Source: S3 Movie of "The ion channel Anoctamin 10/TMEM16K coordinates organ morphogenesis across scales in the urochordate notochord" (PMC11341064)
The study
The authors use CRISPR/Cas9 to disrupt Ano10 in the notochord, a midline rod of 40 cells in this tunicate embryo, and use imaging and drugs to ask what Ano10 does as the notochord takes shape.

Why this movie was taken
It is one of three time lapses (negative control, Ano10 CRISPR, and this one) covering tubulogenesis, the period of lumen formation. This embryo has Ano10 CRISPR plus a Brachyury-driven, gRNA-resistant Ano10 cDNA in the notochord. Green is hCD4-GFP, a plasma membrane marker expressed in notochord cells; magenta is Caveolin 1-mCherry, used to mark the apical/luminal region. Labelling may be mosaic, so some cells may be faint or unlabelled. Confocal, single panel; the matching figure uses maximum projections with anterior to the left. The printed clock runs 00:00:00 to 07:00:00 (read as h:min:s) over 15 frames, about 30 min apart. No scale bar is visible.

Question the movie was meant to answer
How do the shape and position of the notochord cells, and the two markers, change over this period, if at all, when Ano10 cDNA is supplied to CRISPR-targeted notochord cells?

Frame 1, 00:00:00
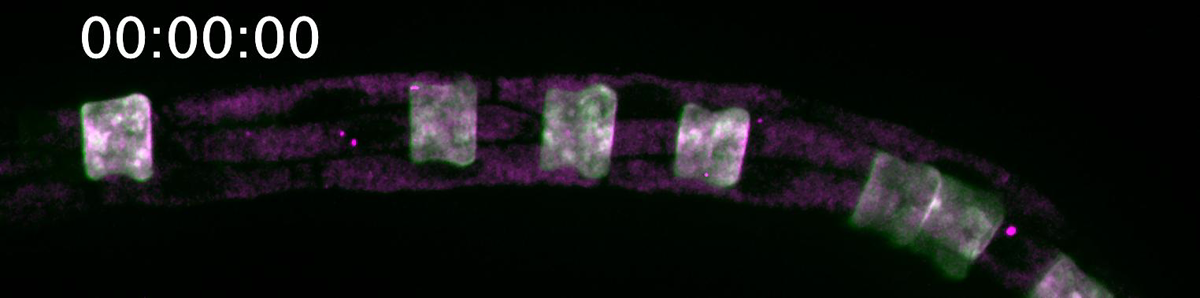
The Ciona notochord is a rod of 40 cells in single file, and here it is about to turn into a tube. In normal embryos each drum-shaped cell elongates, helped by an actomyosin ring at its equator. It then builds an apical domain at the centre of each end face, where it meets its neighbour. Fluid secreted between those faces opens lumen pockets, which enlarge, tilt and join as the cells crawl and flatten into an endothelium-like sheet. The experiment asks whether gRNA-resistant Ano10 cDNA supports this sequence in cells whose own Ano10 is targeted.

The notochord is still at the drum stage. Mosaic hCD4-GFP picks out scattered cells and one touching pair posteriorly, all spanning the rod's width with nearly flat end faces, so intercalation looks complete where we can see it. Several have flared corners and an indented lateral edge, consistent with equatorial constriction. Caveolin 1-mCherry is spread through the cells and in internal patches, with no lumen visible. The pair's shared face has a brighter spot, possibly an early apical domain or simply two stacked membranes. The long bands of Caveolin-channel signal are probably flanking tail muscle, through off-target expression or autofluorescence.

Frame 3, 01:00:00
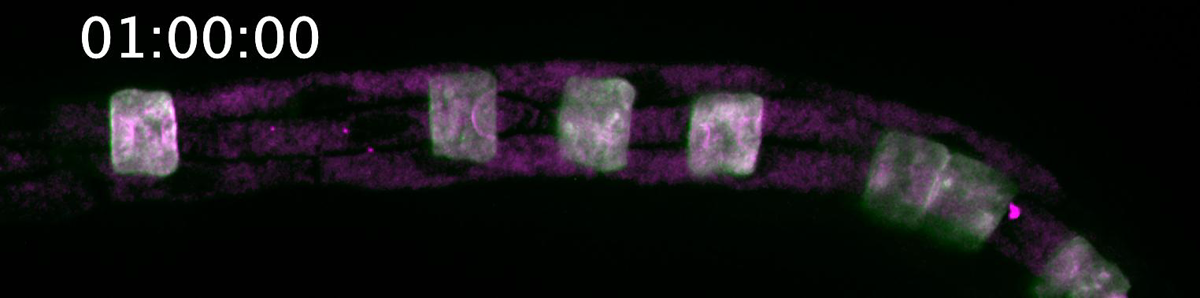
Some cells now appear to be building apical domains and opening the first lumen pockets. Caveolin 1-mCherry, patchy throughout the cells at the start, is gathering near the middle of the end faces. In the second labelled cell from the anterior, faint marks near both faces at half an hour give way to a clear Caveolin-lined arc at the posterior face, bowing into the cell. That is the shape expected if fluid between this cell and its unlabelled neighbour indents the apical membrane. The fourth cell has a smaller arc anteriorly, and the most anterior cell has a Caveolin band inside each face, so both ends may be polarizing. A large vesicle seen in projection could mimic an arc.

Onset is uneven: the posterior pair still has a nearly straight shared face and no clear pocket. Several lateral notches have become shallower, perhaps as equatorial tension eases, but the cells have not clearly lengthened. These early steps suit a working rescue, though one embryo cannot establish it.

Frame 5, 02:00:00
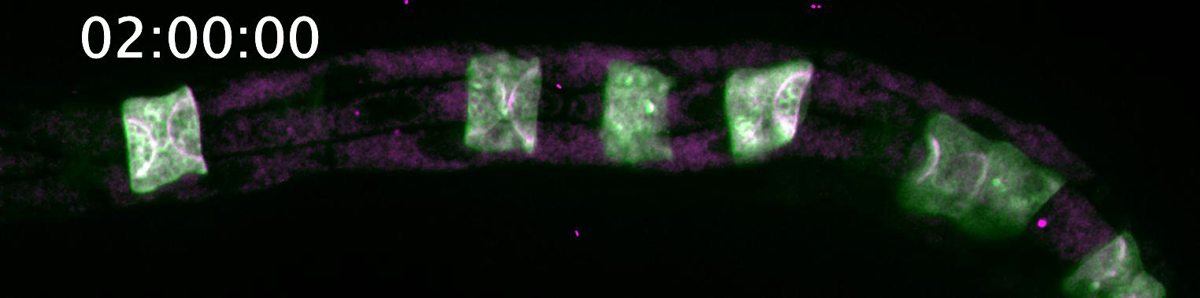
Convincing lumen pockets now dent the notochord cells, and the second labelled cell leads. Its posterior Caveolin 1 arc, about a third of the way into the cell at one hour, reaches mid-cell by 01:30 and meets a fainter anterior arc, so this cell is already biconcave. By two hours its two linings form an X. In the most anterior cell, faint lines at 01:30 become clear arcs bowing from both end faces and leaving a thin waist. The fourth cell carries a broad posterior arc, but its small anterior arc is gone and may have been a vesicle. The anterior member of the posterior pair is indented anteriorly from 01:30. Probably, fluid secretion swells each pocket while apical membrane is added to its lining.

Caveolin stands out more at these linings than in the cell bodies, consistent with apical sorting. hCD4-GFP, however, brightens by roughly a quarter to a half in every labelled cell at once as the Caveolin channel dips even in muscle, so part of the colour contrast probably comes from imaging.

Progress remains uneven: the third cell has no clear arc, and the pair's shared face is curved without a resolved pocket. Drawn-out corners could reflect pocket expansion or early spreading. No lumens have visibly joined.

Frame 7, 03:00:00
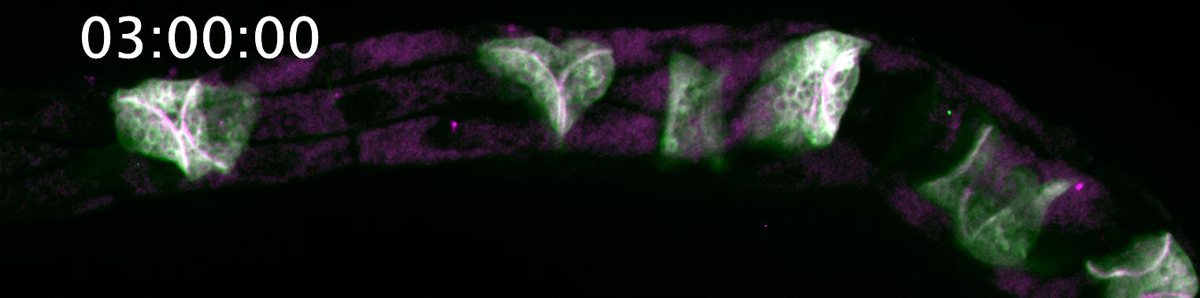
The notochord cells are changing from biconcave drums into spreading cells, mostly in the last half hour. In the second labelled cell, the body narrows to a point on one side of the rod, while broad flanges extend anteriorly and posteriorly along the other. Its Caveolin 1 lining forms a Y, probably two apical membranes squeezed together in the stem and diverging around the lumens. The most anterior cell has a similar X and a longer body, and the fourth cell spreads anteriorly. This asymmetry supports the tilting and crawling of normal tubulogenesis, and favours early spreading as the cause of the drawn-out corners, though pocket expansion probably contributes.

The third cell is now concave at both faces but lags, and the last cell carries a wide Caveolin-lined cup. hCD4-GFP outlines many rounded compartments, possibly vesicles feeding lumen growth, or yolk. The septa still seem to separate neighbouring pockets, so fusion is not yet shown. The sequence continues to fit rescue.

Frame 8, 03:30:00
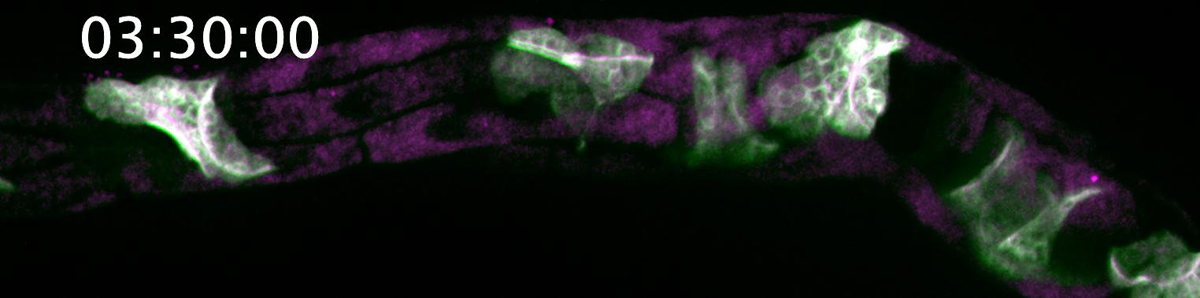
The notochord cells are tilting and crawling in earnest, and one septum between lumen pockets may be opening. The second labelled cell changes most. The stem of its Y has gone, leaving only a faint trace at the far side, and its Caveolin 1 lining now runs almost straight along one side of the rod. The cell has probably pulled its narrow end off the opposite wall, letting the lumens on either side connect. Faint membrane still hangs across the rod, perhaps the cell wrapping around the lumen, so fusion is likely but not proven.

The most anterior cell has slanted instead, with a longer anterior flange along one side and a posterior flange along the other, and still crosses the rod. The fourth cell spreads anteriorly but keeps its Caveolin-lined septum; its rounded compartments look larger, perhaps by swelling or merging. The third cell lags, with a new posterior foot. Spreading and tilting thus proceed cell by cell, still consistent with rescue.

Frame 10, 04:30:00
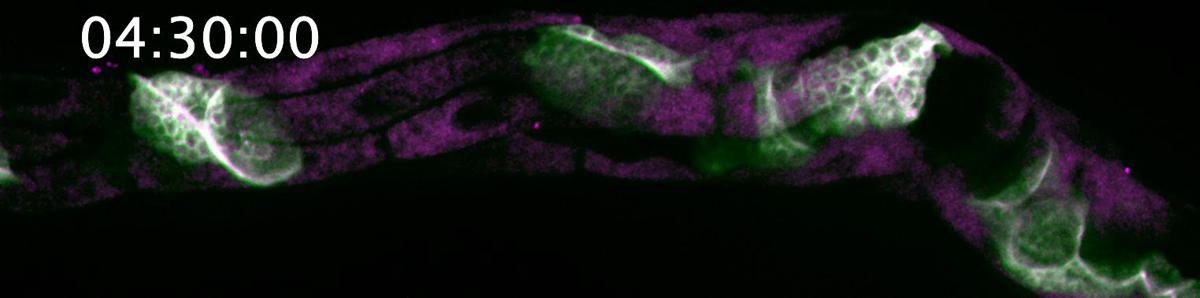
The notochord cells are now flattening around the lumens, the step that turns a row of drums into a tube wall. In the second labelled cell, the Caveolin 1 lining lies obliquely along one side, and the hanging membrane has become a broad, faint oval sheet. The trace at the far side is gone. This favours my idea that the cell wraps around the lumen, and strengthens the case for fusion, though a single projected view cannot show that the lumen is continuous.

The most anterior cell broadens rather than lengthens: its anterior flange shortens by 04:00, then rounded lobes spread on both sides of a diagonal septum. It still appears to separate two pockets. The third cell is catching up: its concave faces pinch together into a narrow waist, probably squeezed by expanding lumens. The fourth cell extends anteriorly while its septum splays into an inverted V. In the posterior pair, feet spread along one wall and a rounded profile appears, possibly a bulging cell body or a pocket seen face-on.

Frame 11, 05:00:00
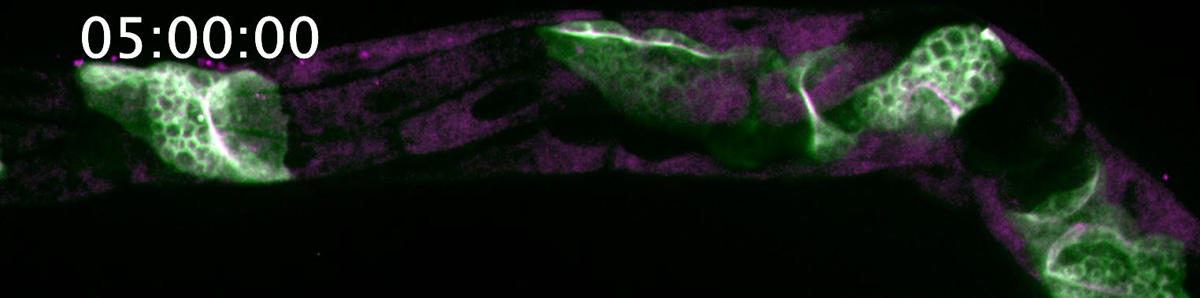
The notochord cells go on spreading into a tube wall, and the fourth labelled cell now makes the biggest change. Its inverted V and bright apex resolve into one smooth Caveolin 1-lined arch, with the cell body draped obliquely over it. Possibly the two apical membranes have unfolded into a continuous lining as the septum gives way, but a turning cell could look the same, and overlying membrane still obscures the cavity. A few of its rounded compartments are now clearly larger, the widest roughly one and a half times across, while typical ones are unchanged. Swelling or merging of a few vacuoles would explain that, as would turning larger ones into view.

The second cell lengthens posteriorly as a thin sheet, its lining nearly parallel to the rod's wall. The most anterior cell sends a tapered flange anteriorly along one side, reversing its earlier shortening, while still keeping a septum. The third cell is now a thin, bowed partition shifted posteriorly, with a foot along one wall, probably stretched by unequal lumen expansion. In the posterior pair, the rounded profile has become a Caveolin-rimmed oval with rounded compartments inside it, so a pocket seen face-on with cell behind it and a bulging body both remain possible. The sequence still fits rescue.

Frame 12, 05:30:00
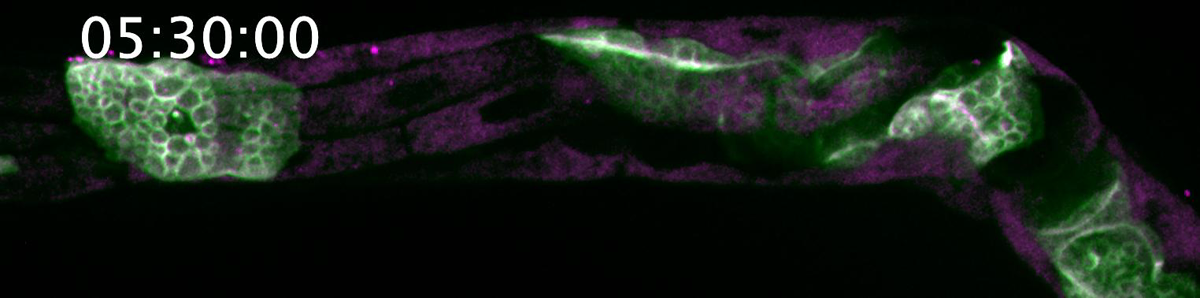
Two more septa seem to give way as the notochord cells become tube wall. The most anterior cell loses its diagonal Caveolin 1-lined septum and becomes a broad sheet of rounded compartments facing us. It has probably tilted or retracted its partition and flattened against the near wall, joining the pockets, although a septum now lying flat in the projection could look the same. The third cell's bowed partition is also gone: thin, oblique strands run along opposite sides of the rod, suggesting that its thin waist opened or tilted away. It now catches up abruptly.

The second cell's lining is straighter, with a few compartments between it and the wall, as expected of a flattened cell. The fourth cell shifts posteriorly and spans the rod again, its arch now an oblique line through the body, so a continuous lining there is not supported. In the posterior pair, the oval rounds up under a smooth Caveolin-lined arch and still holds compartments, so whether it is a pocket with cell behind it or a cell body stays unresolved. Spreading continues to fit rescue.

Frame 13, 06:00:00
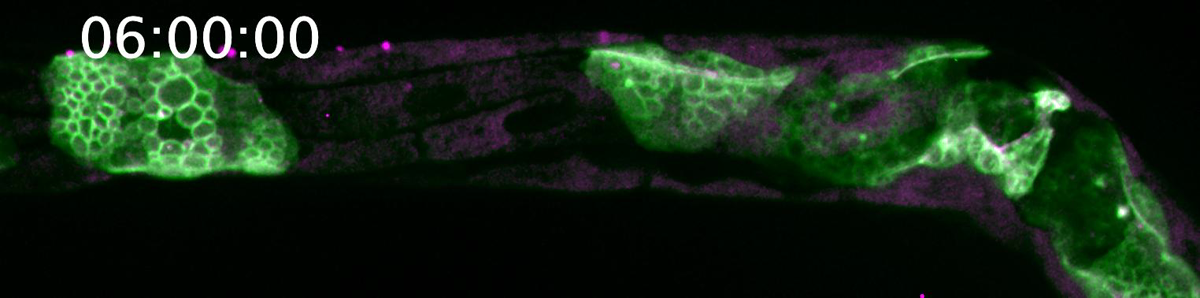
The fourth labelled cell now appears to open its partition, leaving a cavity between its body and the opposite wall. Its oblique line becomes a shallow V of Caveolin 1 lining that faces one dark space, while the compartment-filled body hugs one side of the rod. A bright remnant on the far side stays joined to the body by a faint strand, probably the last part of the cell still to retract or the edge of a wrapping sheet.

The anterior member of the posterior pair also turns: its curved septum is replaced by a thin line along one wall, backed by compartments, and the oval blends into a compartment-rich sheet. The third cell's strand extends posteriorly along the wall, and faint membrane now spreads across the rod. In the most anterior cell no septum returns, favouring true flattening, and some compartments are larger. The second cell's anterior tip draws back slightly. Nearly all labelled cells now look wall-like, consistent with rescue, although continuity between all pockets remains unproven.

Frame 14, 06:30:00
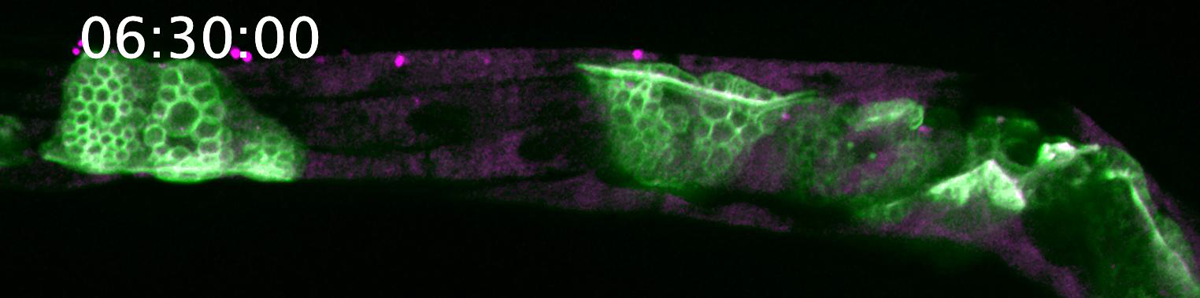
The third labelled cell now shows as tube wall: a broad sheet of rounded compartments crosses the rod between the second and fourth cells, with rounded lobes where it meets each wall. This sheet was only faint half an hour ago, and it favours the idea that the cell's partition opened and the cell wrapped around the lumen. The posterior strand on one wall has shortened into one of these lobes, either retracting or turning to face us.

The fourth cell goes on withdrawing from the middle of the rod. Its posterior arm, which rose across the rod, is gone, and the body is a low, peaked wedge against one wall with Caveolin 1 still strong. Probably it is retracting its last cross-rod connection while spreading along the wall. The far-side remnant is still faintly linked to it but now also meets membrane of the posterior pair, so its ownership is less secure.

The second cell lengthens at both ends, undoing its anterior tip's slight retreat, and its compartment-filled sheet crosses most of the rod. The most anterior cell keeps its sheet and extends a short anterior foot along one wall. No clear drum-like septum returns, still consistent with rescue.

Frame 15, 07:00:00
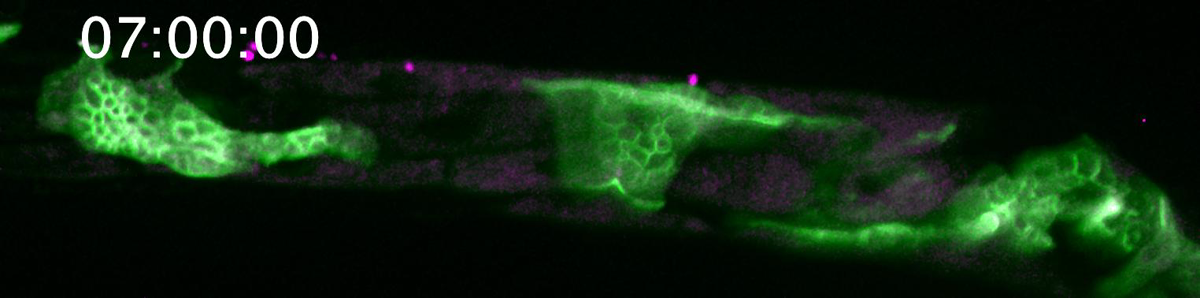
The notochord cells end the movie as elongated, wall-hugging cells, with thin arms still reaching along the tube. The second labelled cell changes most clearly: it lengthens by roughly 40% in the last half hour, with one flange anteriorly and another posteriorly along the same wall, as expected of crawling in both directions. A narrower sheet with a small foot still spans the rod, probably wrapping the lumen. A long, thin band now runs along the opposite wall, anterior to where the fourth cell's wedge sat. It lies where the third cell's sheet met that wall, so it is probably the third cell's edge spreading or turned side-on, though a new flange from the fourth cell is not excluded.

The most anterior cell becomes irregular and pushes a lobe posteriorly. That lobe lies near mid-rod rather than at the wall, and many outlines change together, so the tail may also have rolled or shifted focus.

The far-side remnant is no longer distinct amid compartment-rich membrane, so its owner stays unknown. Caveolin 1 still lines the second cell's flange but no longer marks arcs or septa; its signal is also weaker in muscle.

Overall, the cells went from drums to biconcave, tilted, then flattened shapes, consistent with rescue. Lumen continuity and the rescue itself need counts across embryos.

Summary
The notochord turns from a rod into a tube as its cells build apical domains on facing ends, enclose fluid between them, then tilt, crawl and flatten around the merging lumens. Here the labelled cells begin as drums spanning the rod (00:00). A Caveolin 1-lined pocket dents the second labelled cell by 01:00, it is biconcave by 01:30, and pockets dent several cells by 02:00. By 03:00, the linings form X and Y shapes and the two leading cells are about half again as long as at 02:30. The second cell's septum disappears at 03:30, and its lining lies along the wall by 04:30. The first and third cells lose their clear septa around 05:30. The third is a compartment-filled sheet across the rod by 06:30, and the fourth withdraws from mid-rod at 06:00–06:30, when nearly all labelled cells look wall-like. By 07:00, long flanges run along the walls, although some late changes may reflect tail rolling or focus shifts. Fluid pressure, apical membrane addition and active crawling probably drive this together, but none was measured. Pocket fusion is likely, while a continuous lumen is not demonstrated.

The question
The movie answers the descriptive question well, and the companion movies strengthen the case for rescue without proving it. Cells change from drums (00:00) to biconcave (01:30–02:00), tilted (03:00–04:30), then elongated and wall-hugging (06:00–07:00). Single-file order is broadly kept as cells leave the midline for the walls. Caveolin 1 shifts from diffuse and patchy to lumen-facing linings, clearest at 02:00–04:30, then dims. hCD4-GFP outlines spreading edges and internal compartments; its jump at 02:00 occurs in all labelled cells at once and may be an imaging change. In the control movie, cells pass through the same biconcave, tilted and flattened shapes, with tilting by about 02:20–02:40 and wall-hugging cells by about 04:00; the clocks may not start at the same stage. In the Ano10 CRISPR movie, most cells remain drums with septa through 08:00. Caveolin-lined lens-shaped pockets do form on end faces, but neighbouring pockets do not visibly join and cells do not flatten along the wall. The rescue embryo therefore resembles the control, not the CRISPR embryo, in the steps after pocket opening. With one embryo of each, proof still needs confirmed editing and cDNA expression in these cells, and counts across embryos.

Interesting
1. Rounded compartments fill the cells, and a few become much larger by 05:00–06:00 while typical ones change little. Similar compartments fill control cells, so they are not peculiar to rescue. They could be vacuoles, yolk-derived or endolysosomal bodies, or vesicles supplying the lumen. I am confident they exist, but not of their identity or of fusion, and flattening may simply bring more of them into view. Lysosomal, yolk and fluid-uptake markers, with fast 3D imaging, would separate these options.

2. Cells in one embryo progress unevenly: the second lies along the wall by 04:30, while the third is still pinched at 04:30 and changes abruptly by 05:30. The control embryo is also asynchronous, with some cells still drum-like when others have spread, so this may be normal. Uneven editing, cDNA dose or neighbour state could add to it. The asynchrony is fairly certain and its cause unknown. A tagged cDNA, single-cell genotyping and measured control timing would test it.

3. Caveolin 1 dims late, while hCD4-GFP stays strong. Much of this is probably not biology: between 05:30 and 06:00 the Caveolin channel drops by about a quarter in flanking muscle and by a similar fraction in the most anterior cell, as bleaching, depth or imaging changes would produce. The Caveolin-to-GFP ratio also declines in the control and CRISPR movies. Apical membrane may still be diluted as linings stretch, but this movie cannot show it. Fixed, stage-matched embryos stained for another apical marker would help.

